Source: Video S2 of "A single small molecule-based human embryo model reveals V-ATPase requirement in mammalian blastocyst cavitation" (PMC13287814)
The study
The authors culture human naïve pluripotent stem cells (nPSCs) under conditions intended to make blastocyst-like structures (blastoids), and test what dimethyl sulfoxide (DMSO) does in such cultures.

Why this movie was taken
It is one of a pair, comparing the established PALLY protocol (Video S1) with PALLY plus 0.5% DMSO (this movie). PALLY is PD0325901 (ERK pathway inhibitor), A83-01 (TGFβ/Nodal inhibitor), LPA, LIF and the ROCK inhibitor Y-27632. By the standard protocol, about 75 cells per well are seeded in 400-µm AggreWell microwells in N2B27 medium with Y-27632, given PALLY for 2 days, then LPA and Y-27632 for 2 days. Label-free oblique brightfield, 5× objective, 0.5× tube lens; the dark squares with diagonal lines are microwells, about nine in view. The methods state one image every 2 h, but no clock or scale bar is printed, some movie frames repeat, and the total duration, the movie's start relative to seeding and the cell line are not stated.

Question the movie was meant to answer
How do the cells in each microwell change in shape and organisation over time under PALLY plus 0.5% DMSO?

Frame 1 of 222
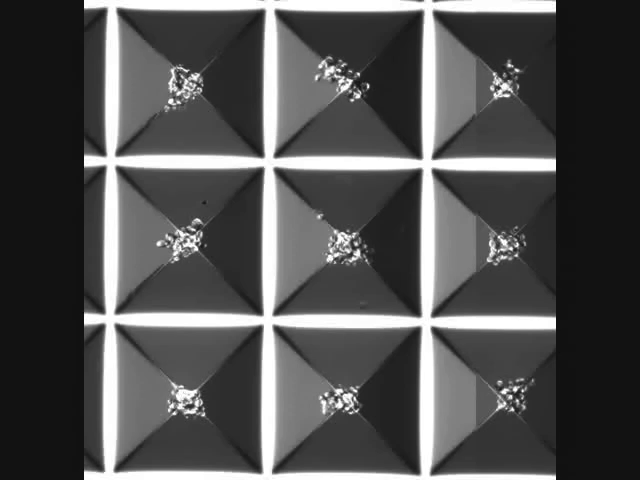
Each microwell holds a small group of human naïve pluripotent stem cells, which resemble the pre-implantation epiblast and, unlike primed cells, can still readily form trophectoderm. The PALLY cocktail exploits this: blocking ERK and TGFβ/Nodal signalling releases cells toward trophectoderm, LPA helps suppress Hippo signalling so that YAP can act in outer cells, LIF supports the naïve state, and Y-27632 limits the actomyosin-driven death that dissociated human stem cells undergo. In blastoids generally, cells adhere through E-cadherin and compact, outer cells polarise and seal into an epithelium, and ion and water transport inflates a cavity, leaving an inner cluster of epiblast-like cells. The experiment asks how 0.5% DMSO alters this course; no marker is present, so only shape can be read, not cell fate.

At this point the cells have gathered at the bottom of each pyramidal well but have not become a tissue. Individual cells remain round and refractile with distinct borders, the aggregates have ragged outlines, and one group still stretches up the wall in two lobes while a few cells lie apart. Adhesion is therefore probably just starting, consistent with a time soon after seeding. The groups also differ in size and packing, and none shows a smooth surface or cavity.

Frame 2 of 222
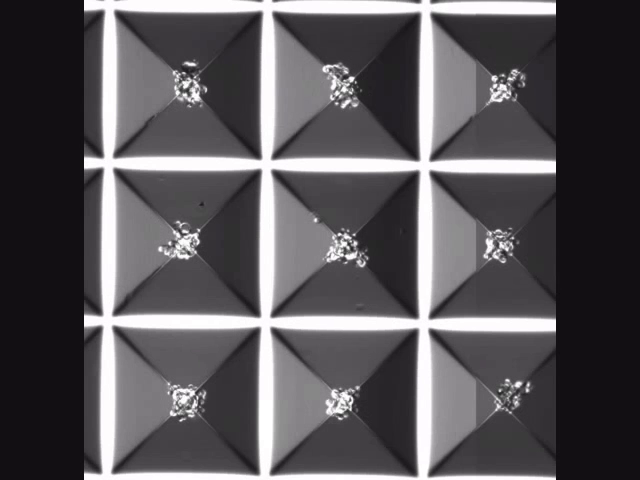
The cells are drawing together into tighter clumps, the first step from a loose pile toward a cohesive aggregate. The two-lobed group in the top-middle well has shortened and its lobes now adjoin, while the wide group in the bottom-middle well has gathered over the well's lowest point. Elsewhere stray cells join small side clusters, as in the central well, where a distinct lobe now projects from the main mass. This suggests that neighbours stick locally first and the clusters merge later.

New E-cadherin contacts probably drive this, helped by cells settling down the sloping walls. Because Y-27632 weakens actomyosin contraction, adhesion and cell rearrangement may contribute more than strong contractile pulling. The isolated cell on the central well's wall has barely moved, so settling does not bring in every cell. Cells remain round and individually visible, so true compaction has not occurred, and no cavity or DMSO-specific effect is evident.

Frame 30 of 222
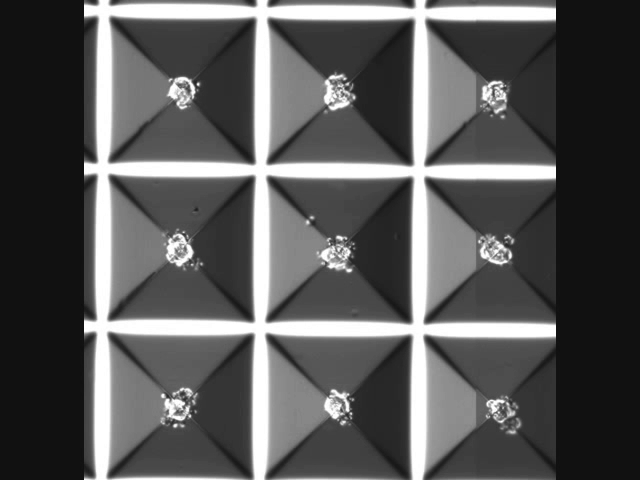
The loose cell piles have become cohesive aggregates, each with a compact core at the bottom of its well. Local clusters merged first, as the earlier note proposed: the central well's projecting lobe was absorbed, and the top-left group, briefly sprawling, drew back into one mass. The cores then tightened more gradually. Several, such as those in the top-left and middle-left wells, now have a more continuous, rounded edge, and the borders between their cells are harder to see. Spreading E-cadherin contacts probably flatten cells against one another and lower the aggregate's surface tension cost, an early form of compaction.

Small round bodies remain around most cores, and the bottom-right aggregate keeps a separate side cluster. These are probably poorly adhesive or dying cells left out of the tissue, though brightfield cannot distinguish them. The bright rims probably reflect curved surfaces; no cavity is evident, and epithelial sealing or trophectoderm identity cannot be inferred.

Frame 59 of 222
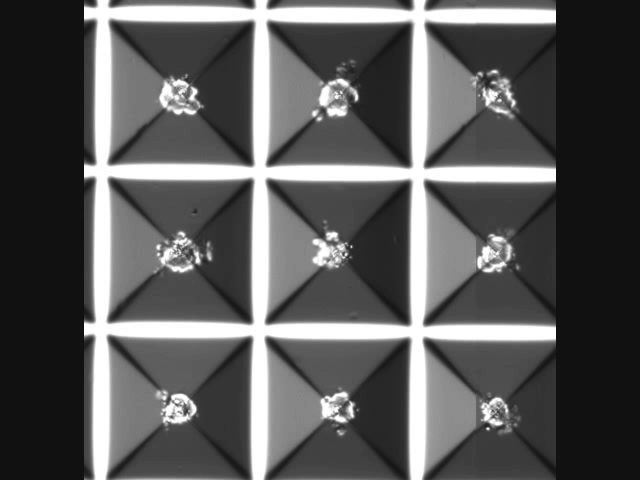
The aggregates are remodelling and sorting rather than compacting steadily. The bottom-left aggregate shed most of its surrounding bodies and ended with a rounder edge, but the middle-right one rounded up early and then became lobed again. Early compaction therefore looks uneven and reversible, more so than my last note implied. The cells also drift slowly out of focus, which merges neighbours optically, so a smooth rim is weak evidence of compaction here. Bulging surface cells suggest that cell-cell adhesion does not yet dominate surface tension; Y-27632 probably contributes by lowering cortical contractility.

Most aggregates broaden, notably the top-left and top-middle ones, from roughly 130 to 150 µm if wells are 400 µm wide. Proliferation could explain this, but so could flattening, looser packing or blur, and no divisions can be resolved.

In the central and top-right wells, a smoother cell mass shifted off the well's lowest point, leaving grainy round bodies beside it. The bodies are probably dying or poorly adhesive cells excluded by cohesive neighbours. The central well's isolated wall cell disappeared early, but whether it joined the aggregate is unclear. No aggregate shows a convincing cavity, and with no comparison culture in view none of this can be assigned to DMSO.

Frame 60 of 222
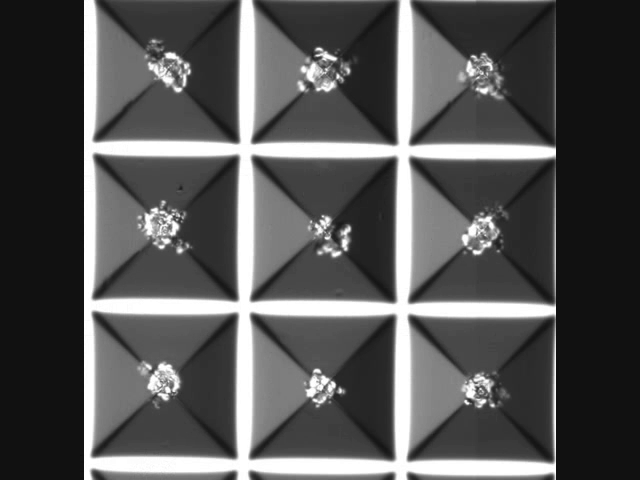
The plate has been moved, and the aggregates look different afterwards, so some of their reshaping may be mechanical. All nine wells shift together in one frame and nearly every aggregate changes outline, which fits handling for a medium change, though which one is not stated. Elapsed time may also be longer here than between other images. However, the aggregates have changed about as much between some earlier images with no large shift, so handling and the cells' own rearrangement cannot be separated.

Either way, the change shows which contacts are weak. In the central well, the grainy bodies and the larger cell mass have apparently swapped sides and come partly apart. The mass now forms a curved, lobed band beside the cluster at the well's lowest point. This supports weak attachment between the two, as expected if the bodies are dying or poorly adhesive cells, but also shows that the mass is not yet one compact tissue. In other wells the main cores stay together while peripheral bodies move, so core contacts probably hold better. The bottom-left aggregate has lost its smooth edge and looks knobbly again, through loosening, a changed orientation or slightly sharper focus. No cavity is evident.

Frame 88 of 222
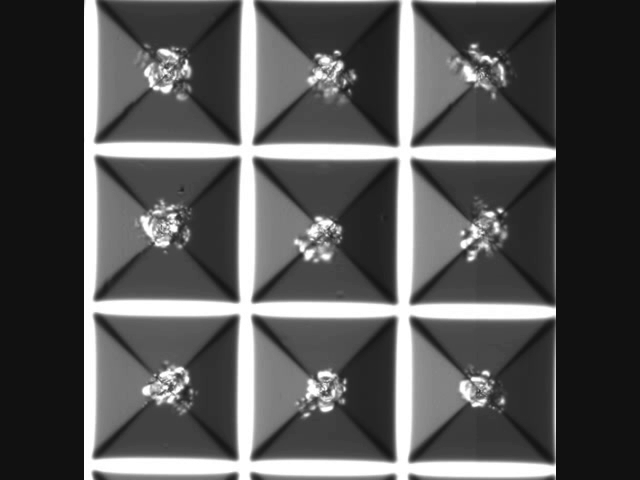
The aggregates are enlarging at the edges and rearranging, but they are not settling into smooth spheres. The top-left aggregate has gone from an elongated mass to a broader, rounder core with arched edge segments, and the bottom-middle one has widened. Proliferation probably contributes, though looser packing could look similar. The arched edges could be patches of surface cells flattening and adhering, but the cells lie out of focus, which also rounds off and merges bulging cells, so they are not evidence of an outer epithelium. No patch encloses an aggregate.

Other aggregates remain weakly cohesive. The middle-right one loses its compact outline and spreads into lobes, so my last note overstated how firmly cores hold. In the central well, the lobed mass quickly comes back against the grainy cluster, then late in the interval lies on the opposite side of it. The top-right aggregate's lobes also shift sides. Such rapid swings fit whole loosely attached groups rolling or drifting between sparse images better than directed migration.

No clear cavity has formed, and DMSO's contribution cannot be separated here.

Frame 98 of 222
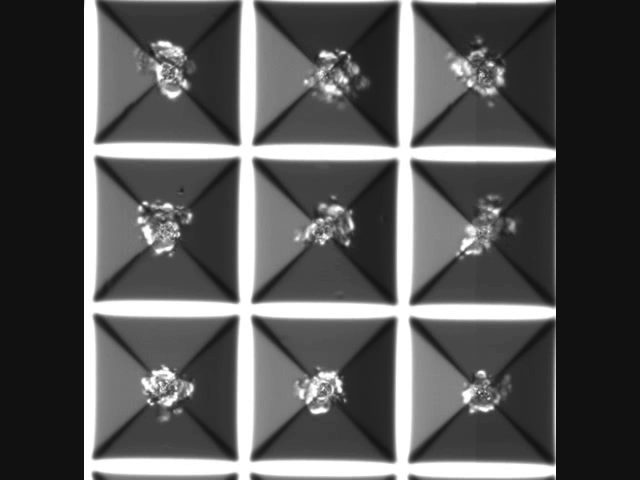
The aggregates are loosening and reshaping as groups of cells. In the central well the lobed mass comes apart around the grainy cluster. A broad, arched band with a darker, smoother interior then appears on one side, before the two come together again as an elongated body. Such an arch could be surface cells that adhere to each other and flatten into an epithelium-like layer, while the grainy cluster stays weakly attached. But the tissue is now further out of focus than before, which smooths the outlines of bulging cells, so an epithelium is only a guess. A small fluid pocket beneath it is possible, though it does not persist clearly and could be tissue tilted up the wall.

The top-left and middle-left aggregates also bulge locally, yet both lose their rounder outlines, so the top-left rounding I described was temporary. The middle-right aggregate strings out up the walls, whereas the bottom-row cores stay fairly compact. Cohesion therefore still differs among wells, probably reflecting variable adhesion and cell survival; no enclosing epithelium or stable cavity is established.

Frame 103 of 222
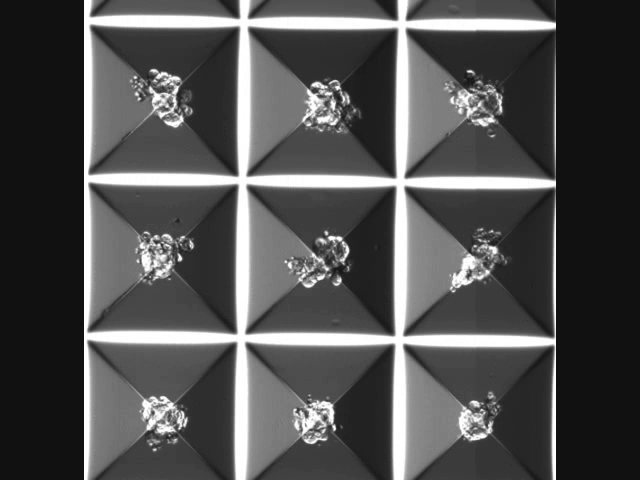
The aggregates barely change until a single abrupt step, when the whole field shifts and comes into sharper focus. The plate was probably handled and refocused, perhaps for a medium change, so most of the new detail is better seen rather than newly built. Cells are still rounded and bulge from nearly every surface, which fits adhesion that has joined them without full compaction; Y-27632 probably contributes by limiting cortical tension. The bottom-row cores are the most cohesive, while the middle-right aggregate stays elongated with a partly separate group.

Grape-like clusters of small bodies beside the top-left and central masses are probably dying cells or fragments left outside the tissue. The central graininess I called dying cells was at least partly defocus, since it fades in most wells on refocusing.

The central well's arch now appears as the edge of a rounded lobe. Adherent surface cells could form that edge, but its textured interior does not establish a cavity.

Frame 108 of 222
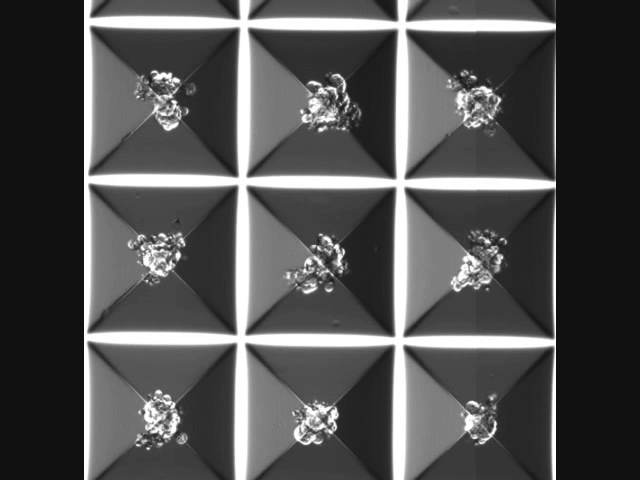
The aggregates stay unchanged through most of this stretch, probably because movie frames repeat, and then all remodel in a single step. The wells hold position this time, so cell rearrangement, rolling and settling are more likely than a large plate displacement, although gentle disturbance remains possible.

The central well's rounded lobe loses its continuous edge and becomes a knobbly stack of separate round cells. Its surface cells were therefore probably not sealed into a stable epithelium, which weakens my earlier reading of the arch, though a rotated lobe could look similar. The middle-right aggregate's side group now lies against a broader main mass, while the top-left one narrows to a waist between two lobes. The top-right core looks rounder, with small bodies gathered to one side, as would fit cohesive cells excluding dying or poorly adhesive ones.

Contacts thus hold local groups together but still allow them to slide or hinge. No cavity is evident.

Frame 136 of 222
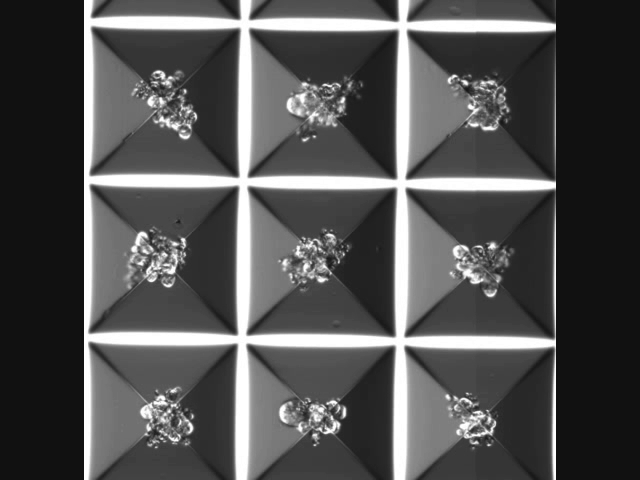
Some aggregates are now probably starting to form fluid-filled vesicles, the first credible sign of cavitation. In the bottom-middle well, a small rounded bulge recurs at the aggregate's edge and, apart from one image in which it is less distinct, enlarges into a smooth sphere. Taking the wells as 400 µm wide, it grows from roughly 45 to 70 µm, too large for an ordinary single cell. The top-middle aggregate develops paler, smooth blisters later, and these broaden on one side.

Such growth fits local groups of surface cells sealing with tight junctions and pumping ions inward, so that water follows and stretches the layer, as trophectoderm does in blastocysts. A swollen dying body or a rounded solid lobe remains possible, because the bottom-middle sphere looks mottled inside and fate is unmarked. The vesicles sit eccentrically, so sealing is probably local, without one epithelium enclosing the aggregate.

Meanwhile the central and middle-right masses gather from strung-out shapes into broader clusters, while the top-left one stays elongated. Progress therefore differs among wells, and DMSO's share cannot be judged here.

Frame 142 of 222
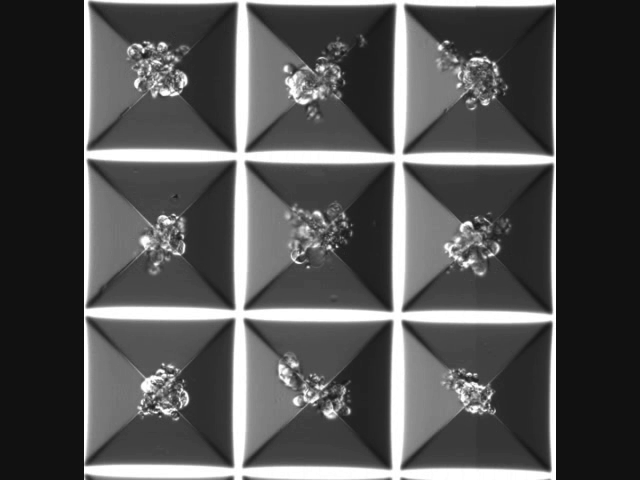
Cavitation, if it has begun, is not yet stable: the candidate vesicles mostly change or disappear when the aggregates rearrange. The bottom-middle aggregate's smooth sphere first swings up the wall and lengthens, then appears as a narrower, textured lobe of several rounded parts on a thin neck. A leaky vesicle may have collapsed, since tight junctions must hold the pumped fluid in, but a solid cell group seen from another side fits equally well, so my vesicle reading is weaker. The top-middle blisters give way to knobbly cells, and a rounded lobe later reappears there.

All nine wells shift in the second of two steps, but the aggregates change at least as much in the first, while the wells hold still. Handling is therefore not needed to explain the rearrangement; loosely joined groups probably roll and slide between sparse images by themselves. After the shift, the central aggregate shows a smooth, pale, thin-edged bulge, a new vesicle candidate, though a swollen dying cell is possible. The top-right core has rounded up, with grainy bodies set apart, consistent with cohesive cells excluding poorly adhesive or dying ones.

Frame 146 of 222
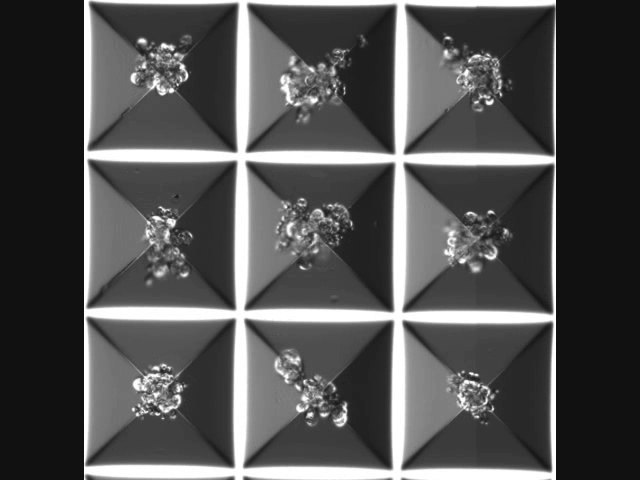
The aggregates hold still, probably through repeated images, then rearrange in one step while the wells barely move, so loosely joined groups have again slid or rolled against one another. The middle-left aggregate changes most: a group of round cells now hangs down the wall below its core, too many to have arisen by division in one step. They were probably hidden behind or packed within the core and swung out on weak contacts.

The bottom-middle aggregate's outlying lobe has become rounder and smoother-edged again while keeping its neck. This makes the collapse I suggested less likely; a coherent group or vesicle seen from another side fits better, although refilling is possible. Its mottled interior still does not prove a cavity.

In the central well, the pale bulge remains but is fainter and partly covered by a broader, knobbly mass, so no growth can be claimed. The bottom-right core looks rounder, with small bodies spread around it, consistent with stronger adhesion inside than at its edge. No aggregate has become a blastocyst-like sphere.

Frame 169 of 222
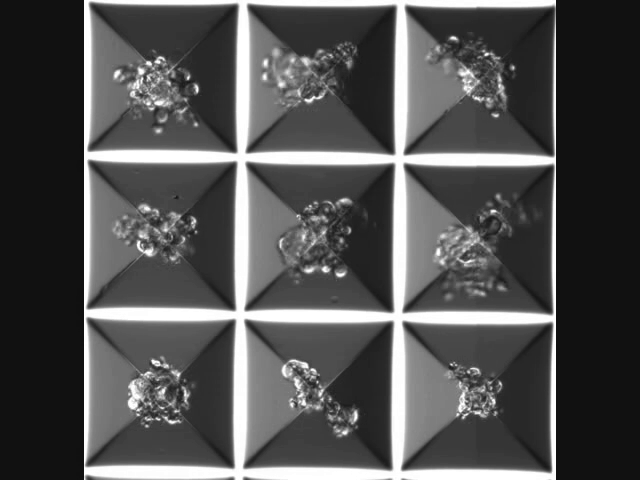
The aggregates are getting broader and more lobed rather than closing into single epithelial spheres. The wells stay almost still while the aggregates change shape in several steps, so loosely joined groups are probably rolling and sliding without a large plate movement. The middle-left hanging group rejoins its core and the mass then stretches sideways, while the middle-right aggregate spreads up the walls in blurred lobes.

The bottom-middle aggregate gives the best sign of fluid uptake: its outlying lobe becomes a pale, smooth oval much larger than one cell, then is replaced by a narrow, knobbly chain with a second cluster. Sealed surface cells may have pumped fluid into a vesicle that leaked, but rotation of a solid lobe could look similar.

The central mass ends with a broad, smooth-edged lobe, and round bulges surround the top-left core; local epithelium, swollen cells or blebs are all possible. The bottom-left aggregate widens but stays cohesive, probably partly through proliferation. No stable cavity encloses any aggregate.

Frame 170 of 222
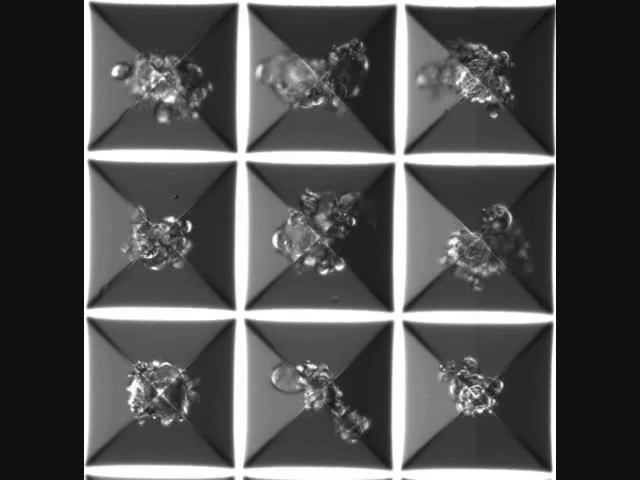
Two aggregates now give the clearest signs so far of fluid accumulation. In the bottom-left well, the mass becomes a rounded body roughly 150 µm across (if wells are 400 µm wide) with a beaded rim of cells, and the well's converging ridges and bright tip show through its middle. A translucent interior inside a cell layer is what an enclosing epithelium filling with fluid would produce, although tissue thinned over the tip could look similar.

In the bottom-middle well, a smooth, thin-edged oval of about 75-85 µm bulges from the end that carried a smaller rounded lobe in the previous image. Its pale interior lacks the mottling of earlier candidates, and it is too large for an ordinary single cell. This strengthens the vesicle interpretation over a rotated solid lobe. Sealed surface cells probably pump ions inward and water follows, though a hidden vesicle swinging into view could also explain such a sudden change. Its eccentric position, with knobbly cells strung out on the other side, fits local sealing.

The top-middle aggregate's side lobe also broadens and shows a partial smooth rim, but its interior is unclear. The middle-left aggregate draws into a compact cluster, while the wells hold still. Without markers, neither wall can be called trophectoderm.

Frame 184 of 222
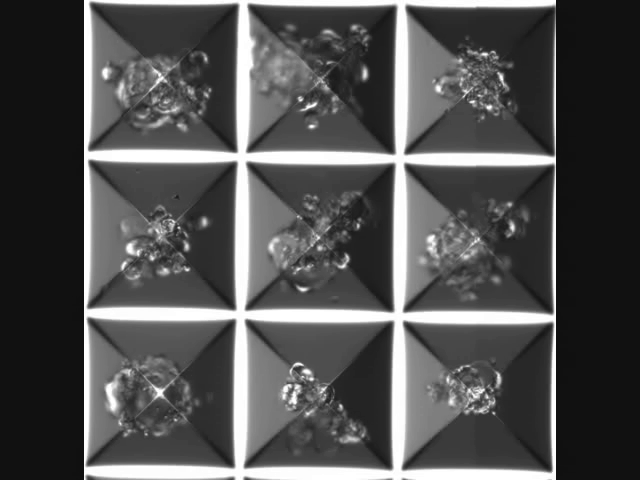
The bottom-left aggregate is probably inflating as one cyst. It widens from about 150 to 190 µm over two steps while the wells hold still, and a beaded rim of cells surrounds an interior through which the well's bright tip and ridges show more and more clearly. That is too fast for proliferation alone and fits fluid pumped behind a continuous cell layer better than mere loosening, although blur leaves the rim's seal unproven.

Elsewhere vesicles form and disappear locally. In the first step, the bottom-middle aggregate loses its large pale oval, leaving knobbly cells. In the second, a thin-edged blister, perhaps 50 µm across, appears near the same end, while pale, out-of-focus rounded bodies lie on another side of the chain. The vesicle may therefore have leaked or burst, as weak tight junctions would allow, or simply swung away and up. Smooth, thin-edged domes also emerge on the central and bottom-right aggregates, and a pale blister on the middle-left one, suggesting that their surface cells too can seal and pump fluid.

The top-left mass widens too, and the top-middle one spreads up the wall as a broad, blurred dome. The middle-left one, compact before, reopens into rounded lobes. Cohesion and cavitation therefore progress at different rates in different wells.

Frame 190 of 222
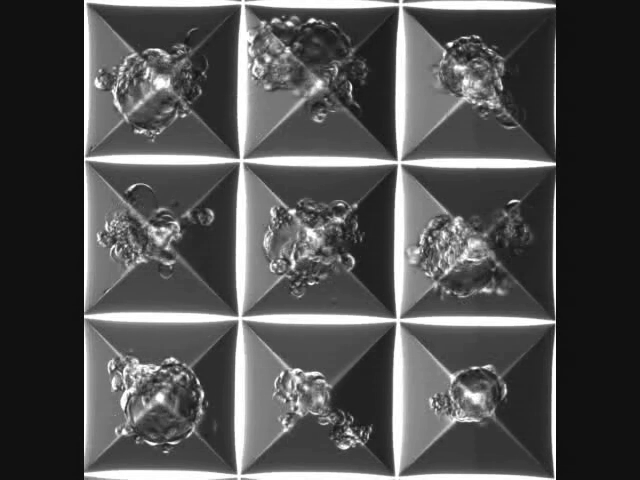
Several aggregates now look like fluid-filled cysts bounded by a cell layer, the closest approach to blastocyst-like form so far. The whole field sharpens in the first step, so better focus reveals part of this. In the bottom-left well, the cyst that had been inflating now has a clear, nearly continuous rim, and it widens from about 180 to 195 µm over the two steps (if wells are 400 µm wide). The ridges show through its interior, as fluid would allow and solid tissue would not, which favours swelling over loosening there. The middle-right aggregate, loose and blurred before, also resolves into a rounded body of about 175 µm with a beaded rim and ridges visible through it, beside a separate grainy group. A cohesive subset of its cells has therefore probably sealed, leaving the rest outside.

After a still stretch, a second step brings a broad translucent dome with a beaded edge on the top-middle aggregate, a larger dome on the top-left one, and a larger, rounder bottom-right one. Ion pumping behind tight junctions probably inflates all three, though rotation may contribute. The middle-left aggregate keeps a thin-walled blister through both steps, so some seals hold. The bottom-middle one stays a knobbly chain, its blister no longer evident. No inner cell cluster or trophectoderm identity can be established.

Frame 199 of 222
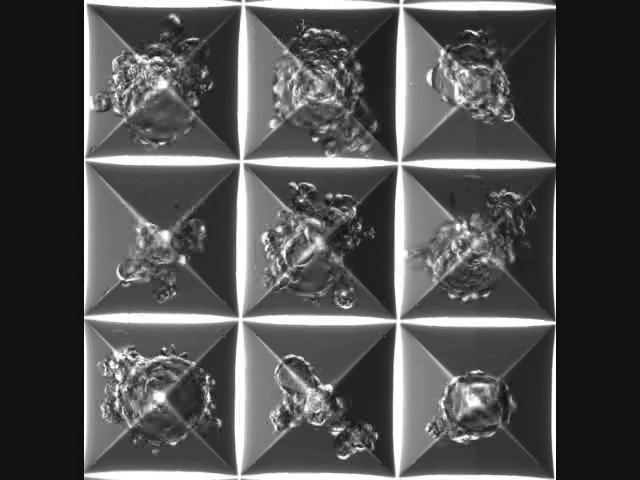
The aggregates are diverging: some cysts hold their fluid and grow, while others change too much for any seal to be confirmed. The bottom-right aggregate widens over two steps, from about 140 to 175 µm if wells are 400 µm wide, keeping its smooth, round outline. Continued ion pumping behind tight junctions probably stretches its wall, with proliferation adding cells. The bottom-left cyst also persists and enlarges, from about 195 to 225 µm, strengthening the enclosed-cavity reading, while small bodies remain outside it. The middle-right rounded body persists at a similar size, with its grainy group still beside it.

The bottom-middle aggregate inflates a thin-edged vesicle of about 100 µm again in the first step, which becomes a narrower oval in the second. This repeated return near the same end fits cycles of sealing and leakage, though rotation could also hide and reveal one vesicle. The top-middle aggregate's beaded-edged dome moves over the well's lowest point and now appears as a beaded ring, roughly 235 µm across, around a textured middle. It has probably rolled so that its cells lie under or over the cavity, although partial deflation is possible. The central and top-left domes remain visible among knobbly cells, so local epithelium and poorly integrated cells coexist. No inner cluster can be identified with confidence.

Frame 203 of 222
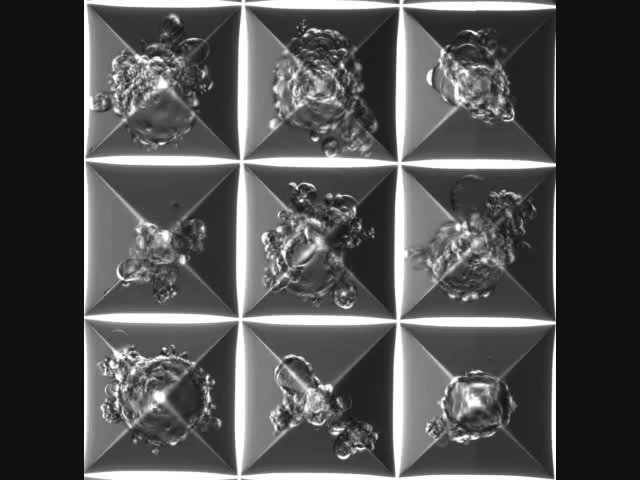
The aggregates do not visibly change over this stretch: every cyst, lobe and peripheral cell cluster keeps its place. The same image is probably repeated, so this stability cannot show that the cysts' seals are holding.

Finer detail appears only in the last frame, through cleaner video compression, and it shows tissue that was already there. Some of the peripheral material on the top-left, central and middle-left aggregates is smooth, round and translucent, so my reading of such bodies as mainly dying or poorly adhesive cells was too simple. Some may be small vesicles where a few cells have sealed and pumped in fluid, although swollen dying cells would look similar.

In the middle-right well, a very faint arc extends beyond the textured mass. It could be the stretched wall of a thin vesicle, but a similar detached arc in the bottom-left well makes debris or an optical edge plausible. Neither establishes a new cavity.

